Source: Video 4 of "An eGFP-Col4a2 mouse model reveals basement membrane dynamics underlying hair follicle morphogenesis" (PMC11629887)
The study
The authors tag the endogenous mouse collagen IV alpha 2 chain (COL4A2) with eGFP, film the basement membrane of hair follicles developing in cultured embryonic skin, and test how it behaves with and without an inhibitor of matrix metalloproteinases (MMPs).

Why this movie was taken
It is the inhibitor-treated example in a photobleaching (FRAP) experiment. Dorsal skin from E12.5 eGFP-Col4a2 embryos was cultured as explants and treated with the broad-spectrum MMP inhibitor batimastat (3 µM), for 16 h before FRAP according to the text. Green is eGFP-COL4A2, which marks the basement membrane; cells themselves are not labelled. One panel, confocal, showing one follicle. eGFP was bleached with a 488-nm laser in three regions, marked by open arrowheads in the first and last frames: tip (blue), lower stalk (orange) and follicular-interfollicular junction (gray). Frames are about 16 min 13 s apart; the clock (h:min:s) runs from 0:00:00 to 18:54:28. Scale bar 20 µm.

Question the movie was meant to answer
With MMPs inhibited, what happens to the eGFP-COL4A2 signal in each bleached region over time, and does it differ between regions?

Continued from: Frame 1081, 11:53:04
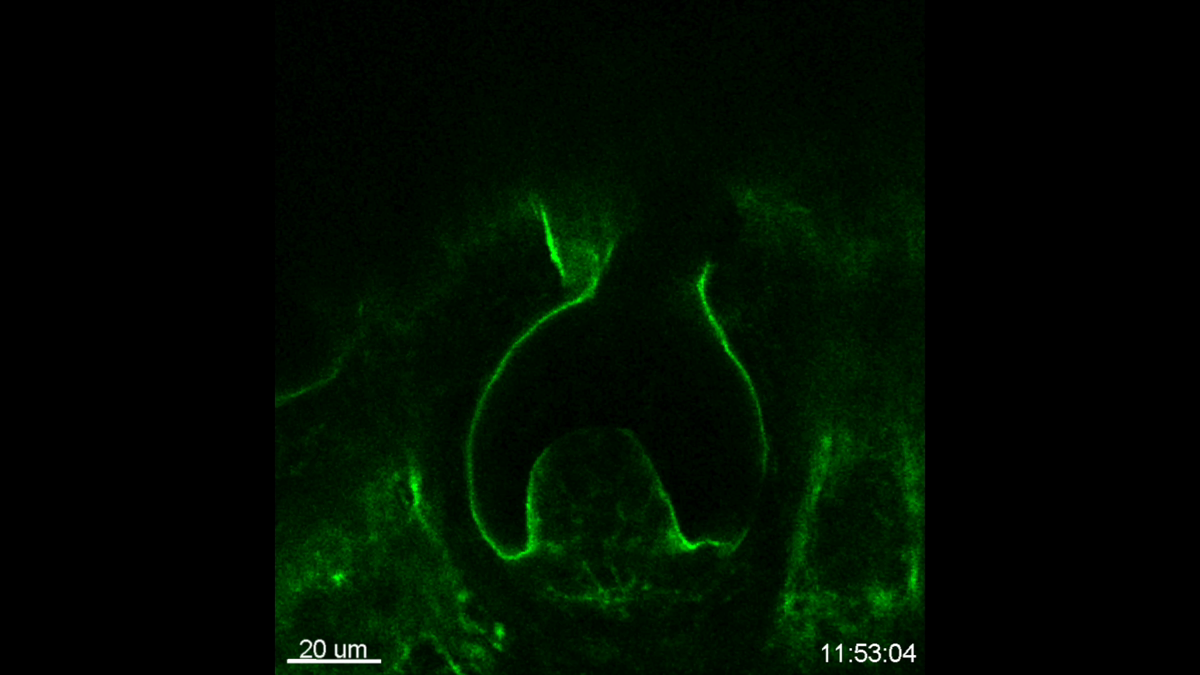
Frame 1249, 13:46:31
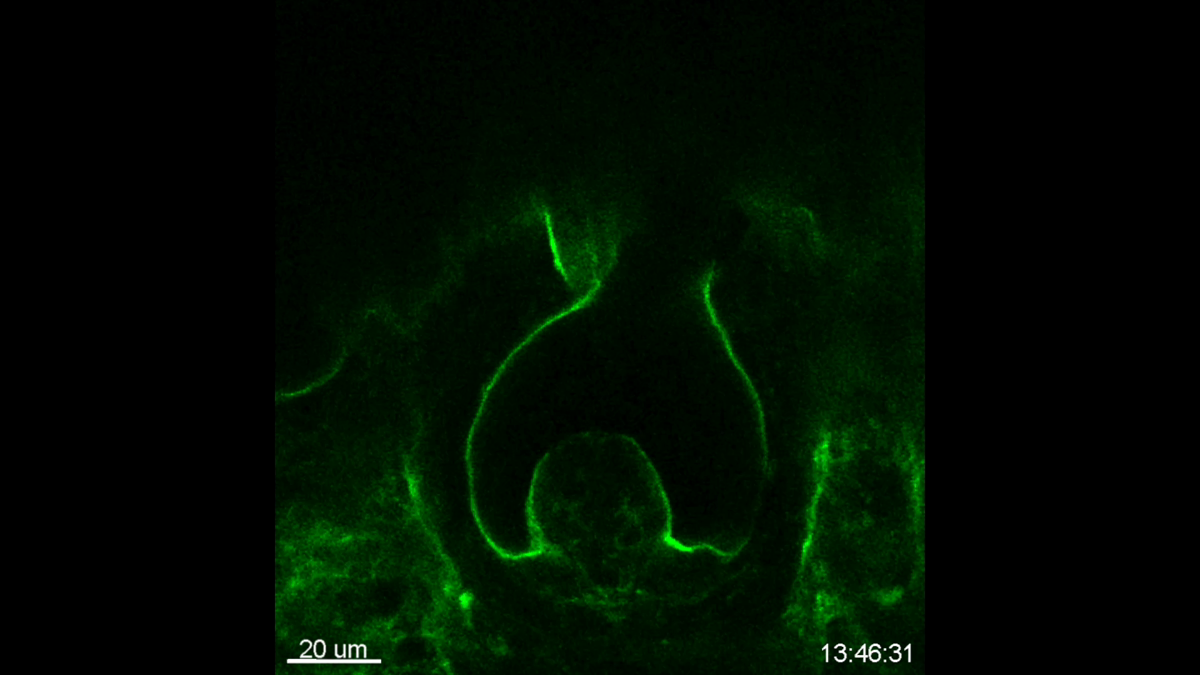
The epithelium tucks in beneath the papilla on the stalk-bleach side while the collagen IV sheet bends to follow. There the corner where flank meets lobe floor moves inward by roughly 3–4 µm, mostly by 12:41, and the base of the ridge narrows from about 31 to 27 µm by 13:14 while the dome keeps its width at mid-height. The flank shortens roughly as much as the floor lengthens, so existing membrane probably moved from one to the other without much new sheet. Epithelial movement or papilla packing could drive this; a shifted plane remains possible. It also reverses the sloping flank seen by 11:04, so that change was temporary.

Fine outlines appear inside the papilla, probably matrix around its cells, as the fibres beneath it fade.

The tip now begins to recover. Its arc, flat for the first eleven hours, is about half brighter, beaded and nearly continuous with the flanks. The brightest bead lies within the mark rather than at its ends, which favours local incorporation of COL4A2 over ingrowth, although papilla matrix touching the apex could add signal. The stalk gap, near 14–15 µm, carries a much weaker thin line. The junction shows no line. A regional difference, tip ahead of stalk, is starting to appear.

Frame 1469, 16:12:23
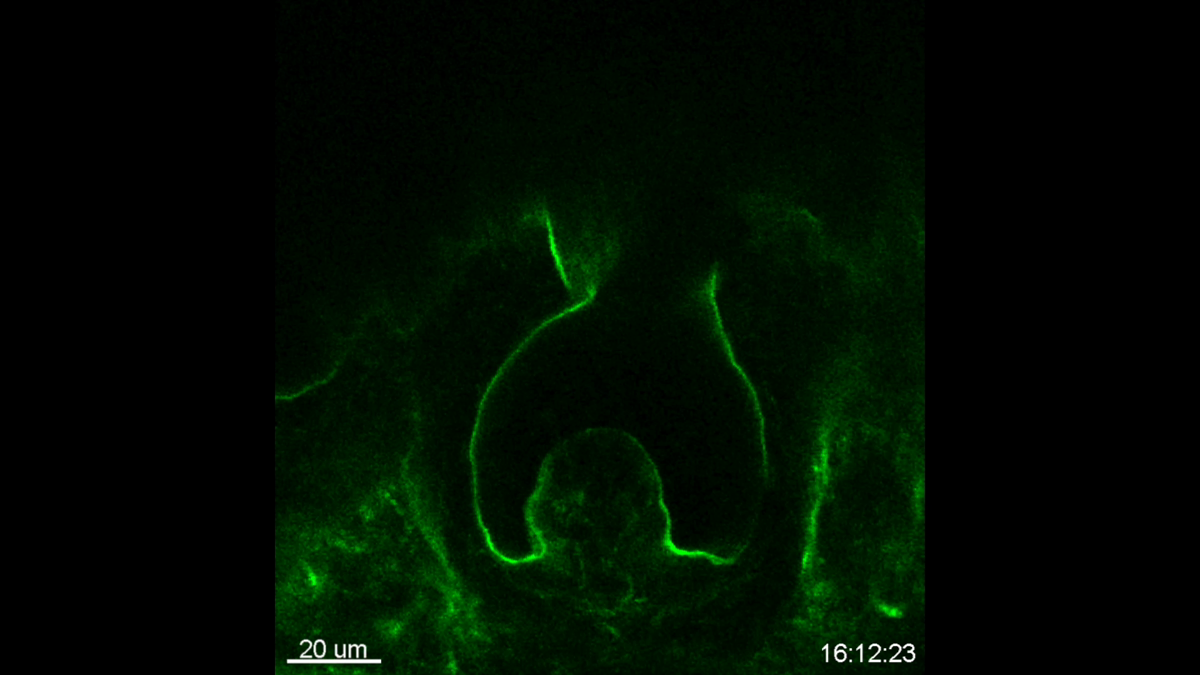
The papilla's upper dome narrows while its basement membrane buckles rather than shrinking away. At mid-height the dome loses roughly 1–2 µm, and by 15:40 both smooth flanks have become wavy, most clearly opposite the stalk bleach. A crosslinked collagen IV sheet should fold like this when it is slack, perhaps because papilla cells pack more tightly or epithelial cells press locally. The pinched base holds and the pocket deepens by only 1–2 µm. The neck reopens by about 2 µm around 14:50 and stays wider; tilt could contribute.

COL4A2 keeps accumulating at the tip. The arc over the apex brightens by about another quarter and now runs unbroken between the flanks, which have not dimmed, so the closing of this mark reflects added signal in it. New incorporation is the likeliest source; brighter matrix inside the papilla may contribute.

The lower lobe's upturned edge fades and its labelled floor shortens, so the stalk gap appears 2–3 µm wider and the thin line in it weakens around 15:00–16:00. Because the neighbouring membrane is lost from view, tilting out of the plane is likelier than stretching or loss. With no line at the junction, the tip is clearly ahead of the other two sites at sixteen hours.

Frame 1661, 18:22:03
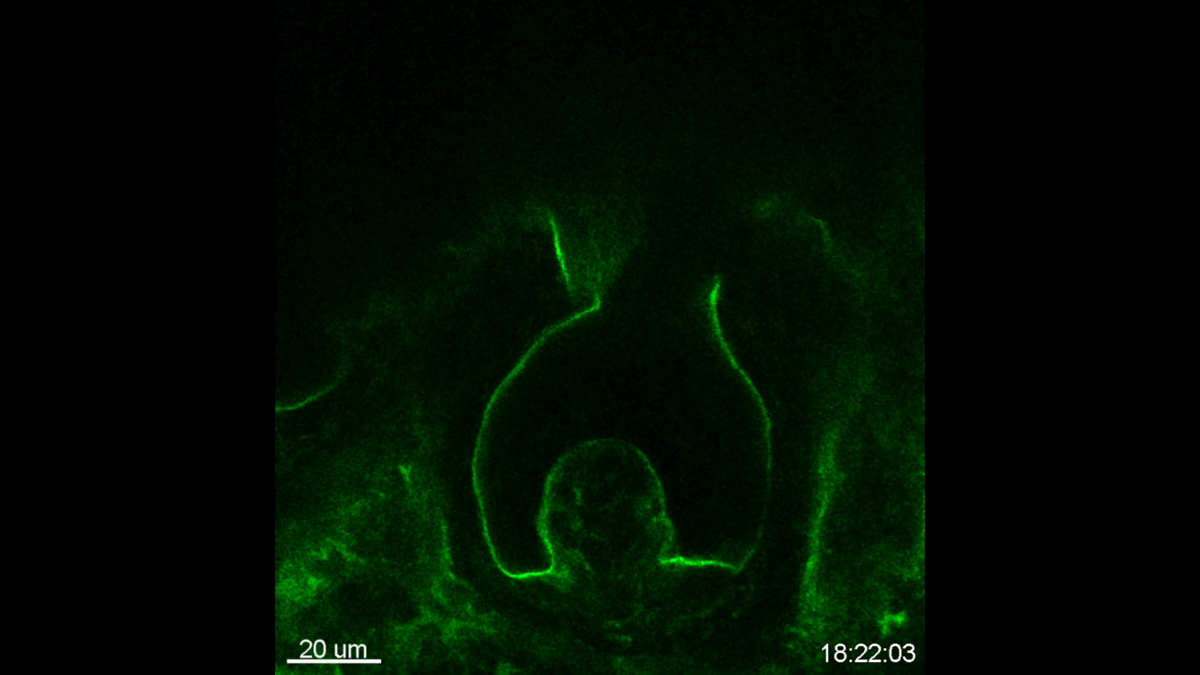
The epithelium continues to undercut the papilla, narrowing its lower half and base by roughly 2 µm while the upper dome nearly keeps its width. Most of this occurs between 16:12 and 17:17. On the stalk-bleach side, the lobe floor now extends inward beneath the flank, as it did at 12:41. Existing collagen IV sheet may be rolling around the corner as epithelial lobes close or papilla cells compact, though a shifted plane could add to it. Opposite, the wavy flank smooths, so that buckling was temporary. Fine outlines inside the papilla sharpen, probably pericellular matrix.

The tip mark has largely closed: its arc is more than twice as bright as before twelve hours and reaches about half or more of the labelled dome membrane beside it. The opposite unbleached stalk has not brightened to match, so general brightening cannot explain this, and slow COL4A2 incorporation is likely, with some papilla matrix possibly added.

The lower lobe's upturned edge reappears and the stalk gap returns to about 15 µm, supporting tilt for its earlier widening. A thin line now crosses it continuously and holds from 17:17, at roughly one sixth of the stalk membrane above. It probably reports slow incorporation, though better focus may help. The junction shows no line. Recovery now differs by region: tip most, stalk little, junction none detected.

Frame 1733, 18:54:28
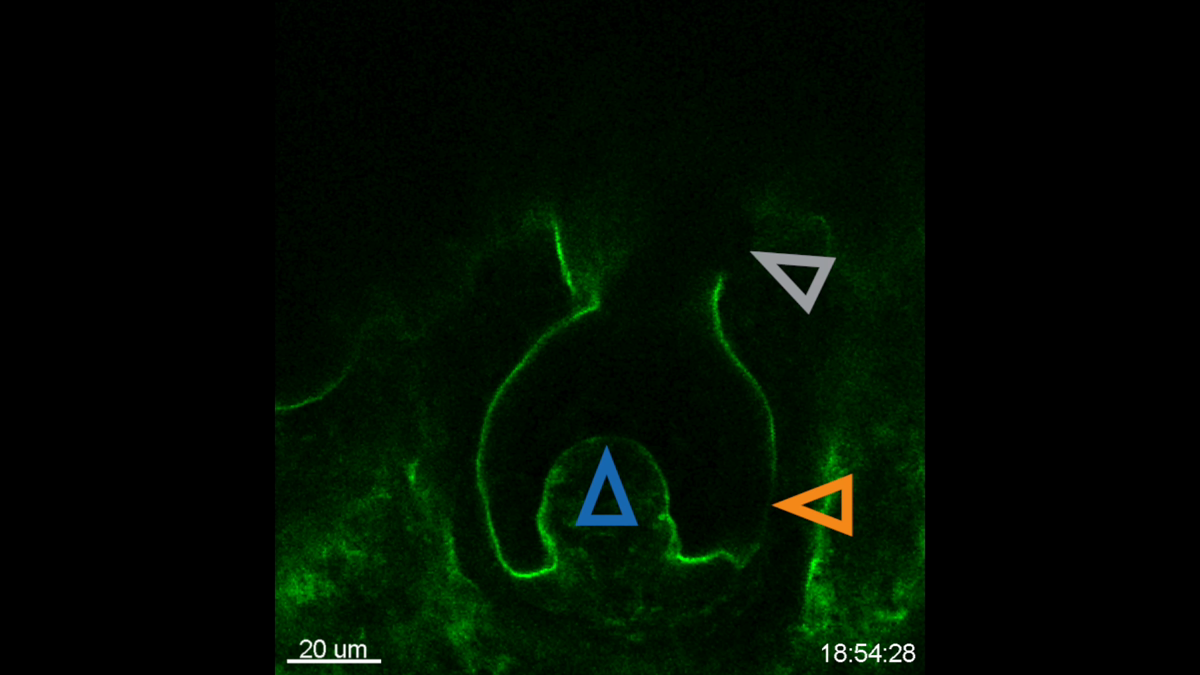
The undercutting of the papilla partly reverses: in the last half hour its base reopens by about 1–2 µm while the dome keeps its width. On the stalk-bleach side, the corner shifts back outward, and the lobe floor shortens and becomes wavy. This fits anchored collagen IV sheet rolling back and buckling as epithelium or papilla relaxes, although tilt could contribute. The undercutting described at 18:22 was therefore at least partly temporary.

The COL4A2 in the bleach marks holds through this movement. The thin line across the stalk gap persists at about the level of 18:22 after a small dip, so it was not a single-frame focus effect, but it remains far dimmer than the stalk membrane above. The tip arc stays continuous, at about half or more of the brightness of the membrane beside it. The junction shows no line. After nearly 19 hours with MMPs inhibited, recovery is partial at the tip, slight in the lower stalk and undetected at the junction. It came late: the tip barely changed for eleven hours, so the network was stable for most of the movie. Attributing the delay to batimastat requires the untreated comparison.

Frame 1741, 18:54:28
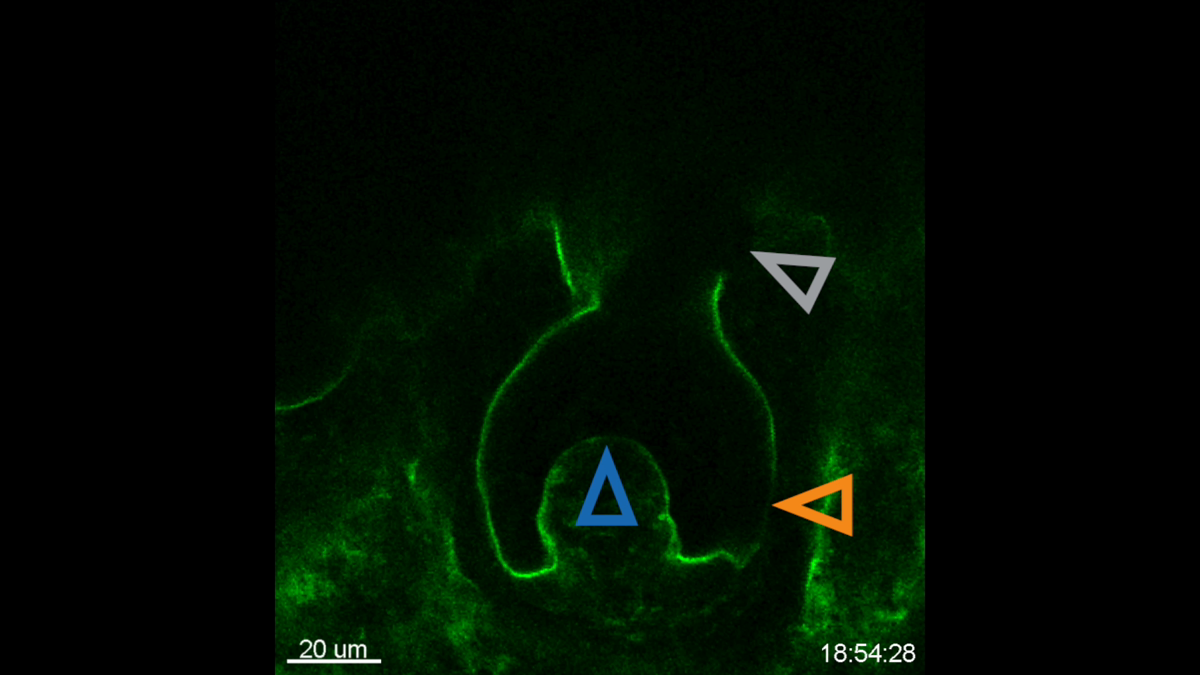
The follicle has had no further time to respond: the clock still reads 18:54:28 and this is the final time point held on screen, so the unchanged signal adds no evidence about collagen IV stability, nor about whether the papilla base would have kept reopening.

The end state is therefore the one already described. The COL4A2 network carries a continuous arc over the papilla's apex that is dimmer than its flanks, a thin weak line across the lower-stalk gap, and no visible line at the follicular-interfollicular junction. The epithelium and papilla reshaped this sheet repeatedly, yet labelled membrane did not visibly spread in from the edges of the marks. That fits a crosslinked network into which new collagen IV was inserted slowly and late under batimastat, most at the tip. Low synthesis in the explant or photobleaching during imaging could also have kept recovery faint, and matrix inside the papilla may add to the arc.

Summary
The follicle's basement membrane is a crosslinked collagen IV sheet between epithelium and dermis, folded over a mesenchymal dome, probably the dermal papilla. The epithelial lobes can move deeper only if this sheet bends, stretches or gains material. With MMPs inhibited, it mostly bent, and for about eleven hours it kept its bleach marks almost unchanged. In the first hour the neck bent inward, which reversed by 5:08. By 7:34 the dome had swollen slightly and its pocket deepened. From about 12:10 the epithelium undercut the papilla, narrowing its base from about 31 to 27 µm by 13:14 and again by about 2 µm after 16:12, with a slight reopening at 18:54. The flanks buckled around 15:40. Over the whole movie the pocket deepened from roughly 20 to 27 µm, while the labelled stalk above its mark stayed near 45 µm long. From about 12 h the tip mark filled, without labelled membrane visibly spreading in from its edges. Tilt or focus change probably contributed to several shape changes.

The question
COL4A2 recovery was slow and differed by region. The tip's faint arc stayed flat until about 11 h, then more than doubled by 17–19 h, becoming continuous at about half or more of the brightness of the dome membrane beside it. The lower stalk kept a gap of about 12–15 µm; a thin line rose above background from about 9–10 h and reached roughly one sixth of the stalk membrane. The junction showed no line, although it was hard to see from the start. In the untreated example (Video 2), tip and lower stalk reach roughly half or more of the surrounding membrane by about 5 h, and only the junction stays mostly dark. At 5 h here both marks were still essentially at starting levels. This fits batimastat delaying incorporation, most strongly in the lower stalk, but it compares one follicle each, and the untreated follicle is at a different stage. In other work, collagen IV in embryonic mouse skin was also very stable, including at the follicle rim (PMC10557719).

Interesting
First, the tip stays flat for eleven hours and then fills, starting from beads inside the mark. Inhibition may weaken with time, or synthesis by epithelium or papilla may rise. Confidence is moderate that the arc brightens, low for the cause, because signal inside the papilla also rises. Re-dosing batimastat, with volumetric imaging of photoconvertible collagen IV, would separate these.

Second, the papilla base pinches, its flanks buckle, and both partly reverse. The sheet may be slack and pushed by contractile epithelium or papilla cells. I am moderately sure of the shape change in this plane, less of its cause. Membrane-labelled cells filmed in 3D, with myosin inhibition or laser ablation, would test it.

Third, the stalk membrane keeps its length while the pocket deepens, so expansion may concentrate near the tip. The dome's unbleached flanks also dim until about 11 h and then partly recover, which fits dilution but also obliquity or imaging bleach. Confidence is low to moderate, from one follicle in one plane. A ladder of small bleach marks, with and without batimastat, would map local strain.

